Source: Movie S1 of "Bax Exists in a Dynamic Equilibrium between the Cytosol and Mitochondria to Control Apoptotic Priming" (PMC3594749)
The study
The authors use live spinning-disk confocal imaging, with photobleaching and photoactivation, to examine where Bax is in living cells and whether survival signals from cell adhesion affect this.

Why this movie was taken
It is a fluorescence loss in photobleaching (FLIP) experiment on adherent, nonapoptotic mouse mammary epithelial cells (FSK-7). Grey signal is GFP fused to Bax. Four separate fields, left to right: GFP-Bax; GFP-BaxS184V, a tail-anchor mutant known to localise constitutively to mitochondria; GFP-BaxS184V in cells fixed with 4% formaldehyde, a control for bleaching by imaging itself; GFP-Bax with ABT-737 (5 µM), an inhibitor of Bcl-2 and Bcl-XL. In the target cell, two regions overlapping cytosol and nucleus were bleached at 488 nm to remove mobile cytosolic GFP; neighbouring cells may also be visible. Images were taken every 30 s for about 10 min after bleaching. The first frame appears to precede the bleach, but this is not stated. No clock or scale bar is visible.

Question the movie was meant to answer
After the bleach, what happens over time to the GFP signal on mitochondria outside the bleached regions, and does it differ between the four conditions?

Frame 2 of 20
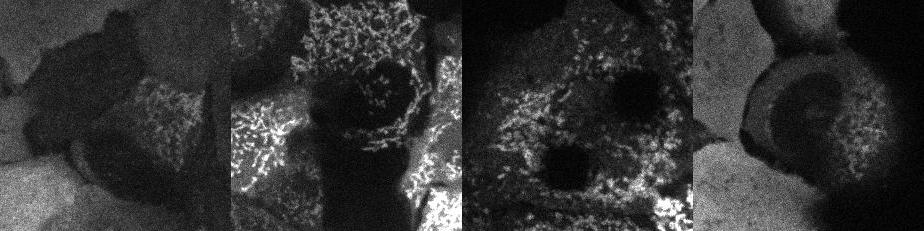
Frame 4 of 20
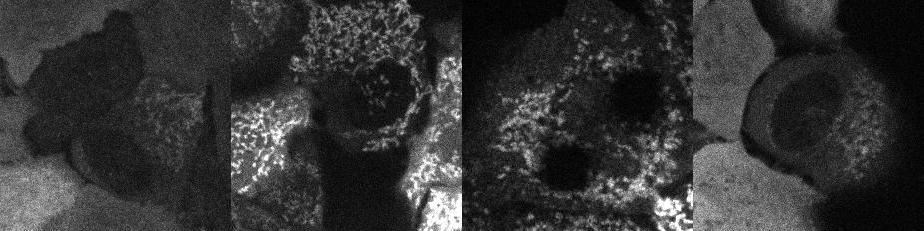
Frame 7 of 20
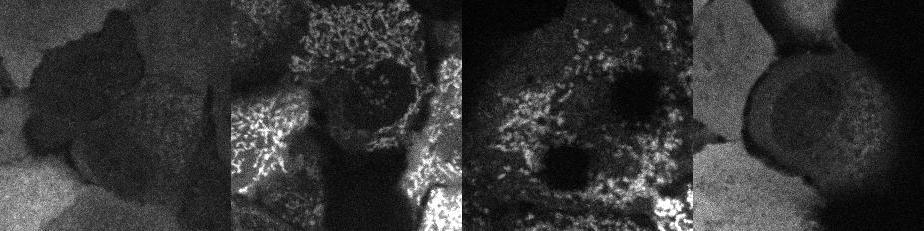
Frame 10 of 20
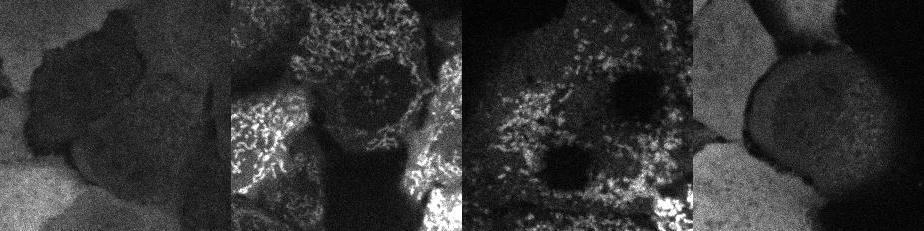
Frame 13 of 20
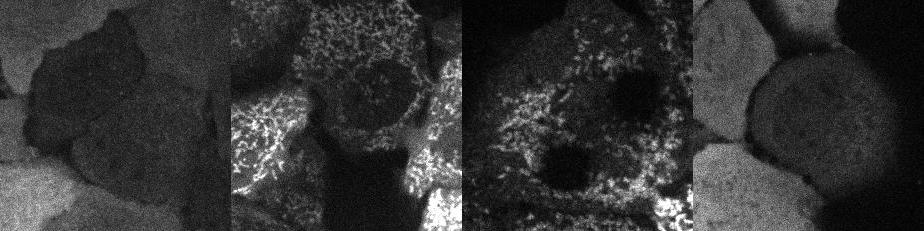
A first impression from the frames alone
The tail-anchor mutant reappears on bleached mitochondria while the protected network dims. Mitochondria beside the nucleus that were dark after the bleach become faintly visible again in late frames, while the protected threads in the same cell lose about half their contrast. Haze rises in the bleached cytoplasm and nucleus over the same period. Inference: a mutant described as constitutively mitochondrial still transfers between mitochondria through a mobile pool. Mitochondrial fusion, lateral spread along connected tubules, or organelles moving in could produce part of this. Bright neighbours keep their contrast, so imaging or focus is unlikely to explain it.

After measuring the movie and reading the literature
Mutant Bax returns to bleached mitochondria, as published
In one cell whose mitochondria were partly bleached dark, a mutant of the death protein Bax slowly and faintly reappeared on the dark ones while fading from the others, which fits the exchange through the cytosol that the authors already report.

What cannot be tested comes first: no S184V cell here carries a matrix marker or lacks fusion, so the route by which signal reaches bleached mitochondria is inferred. All measurements are from one cell.

Bax is a death protein, mostly cytosolic in healthy cells. The S184V change in its tail keeps it largely on mitochondria. The first reader saw bleached mitochondria becoming visible again while the unbleached network dimmed, and proposed transfer through a mobile pool.

The observation holds in 1 of 1 S184V cells. Network contrast falls to 0.60 of its first post-bleach value, while contrast in bleached cytoplasm rises from the noise floor. It reaches about 31% of pre-bleach contrast, but one bright spot at the nuclear rim carries much of that. Without the spot, repeatable contrast still rises from 0.9 to 4.5, and the pattern still matches the pre-bleach pattern (0.52; best shifted null 0.43). Two neighbours stay steady and 2 of 2 fixed bleached boxes do not recover, which argues against focus, imaging loss and GFP reversal. The cell's total falls only 9%.

The interpretation is supported, with limits. Haze fills the nucleus with a half-time near 140 s, ahead of thread recovery; this needs a mobile pool. Recovery shows no front from protected tubules, though bands nearest them hold residual signal. The bright spot may be an organelle moving in. A simple exchange model fitted only moderately. Spread along tubules or movement may therefore contribute. In Movie S6 a bleached matrix marker stays at 7-8% while Bcl-XL returns to 48% (Fig. 3B, n = 13), but over about 100 s and for another protein. Wild-type fields gain haze without contrast, a weak control because wild-type holds little contrast anyway.

None of this is new. The paper states that S184V surprisingly also dissociates, with a half-time near 600 s; this cell gives about 685 s. Fig. 1A shows this very cell and plots the loss for 17 cells. Fig. 2A measures arrival of photoactivated S184V, and Fig. 2C bleaches a region and reports that S184V reassociates there after leaving other mitochondria. That is the reader's claim, tested more directly. PMC9613888 describes such exchange for Bcl-XL and Bcl-W.

The remaining gap is a recovery curve for this cell's bleached zone and a matrix-marker control over 10 minutes. Conclusion: real, correctly read, already the paper's own finding; low interest.

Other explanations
1. Fusion or lateral spread along tubules: main route about 7%, contributor about 30%. For: protected tubules touch the zone; no matrix marker with S184V. Against: no front. In S6 (1 of 1 cell measured) bleached DsRed-mito stays at 0.07-0.08 while Bcl-XL goes 0.11 to 0.48, and Fig. 3B plots this for n = 13; but that is another protein and about 100 s, not 10 min. 2. Unbleached organelles moving in: main route about 5%, contributor about 30%. For: the single bright spot reaches protected-level contrast (99th percentile 32 against 35), with a transient jump at frame 9 (17, 25, then 13). Against: it brightens in steps at nearly one place (within about 3 px from frame 4), and structure returns without it. 3. Focus or imaging bleaching: about 1-2%; neighbours and fixed cell steady. 4. Reversal of GFP from a dark state: about 1%; 2 of 2 fixed boxes do not recover. 5. New or maturing GFP: under 1%; cell total does not rise.

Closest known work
PMC3594749 (source, opened): nearest. Same protein, same cell, same conclusion; only the bleached-zone curve of this cell is unplotted, so nothing conceptual is left as new. PMC9613888 (passages opened): Bcl-XL and Bcl-W exchange between mitochondria and cytosol by FRAP and photoactivation; different protein. PMC5020405 (passages opened): Bax retrotranslocation with VDAC2; mentions S184L; no S184V FLIP in the passages read. PMC5864878 (abstract only): models Bax retrotranslocation.

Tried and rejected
Front from the boundary: none seen, but near bands carry residual signal; my first statement that the farthest zone gains far more was inflated by one spot and is narrowed. Excluding the spot: recovery persists at a lower level. Exchange model: moderate fit at grid limit, not used. Spots over the nucleus: 8 of 8 at or below their early peak, 0.50-0.98, but one hardly changes (0.98), and peak values are noise-biased; 25 neighbour spots stay 71 to 69. Isolation of those spots cannot be shown in one plane. Wild-type comparison: bleached haze rises in 2 of 2 fields without contrast gain, but wild-type has little mitochondrial contrast even when protected (5.2 to 2.2; 7.1 to 3.2), so it is a weak negative control. S3 and S5 viewed; S7 opened, not analysed.

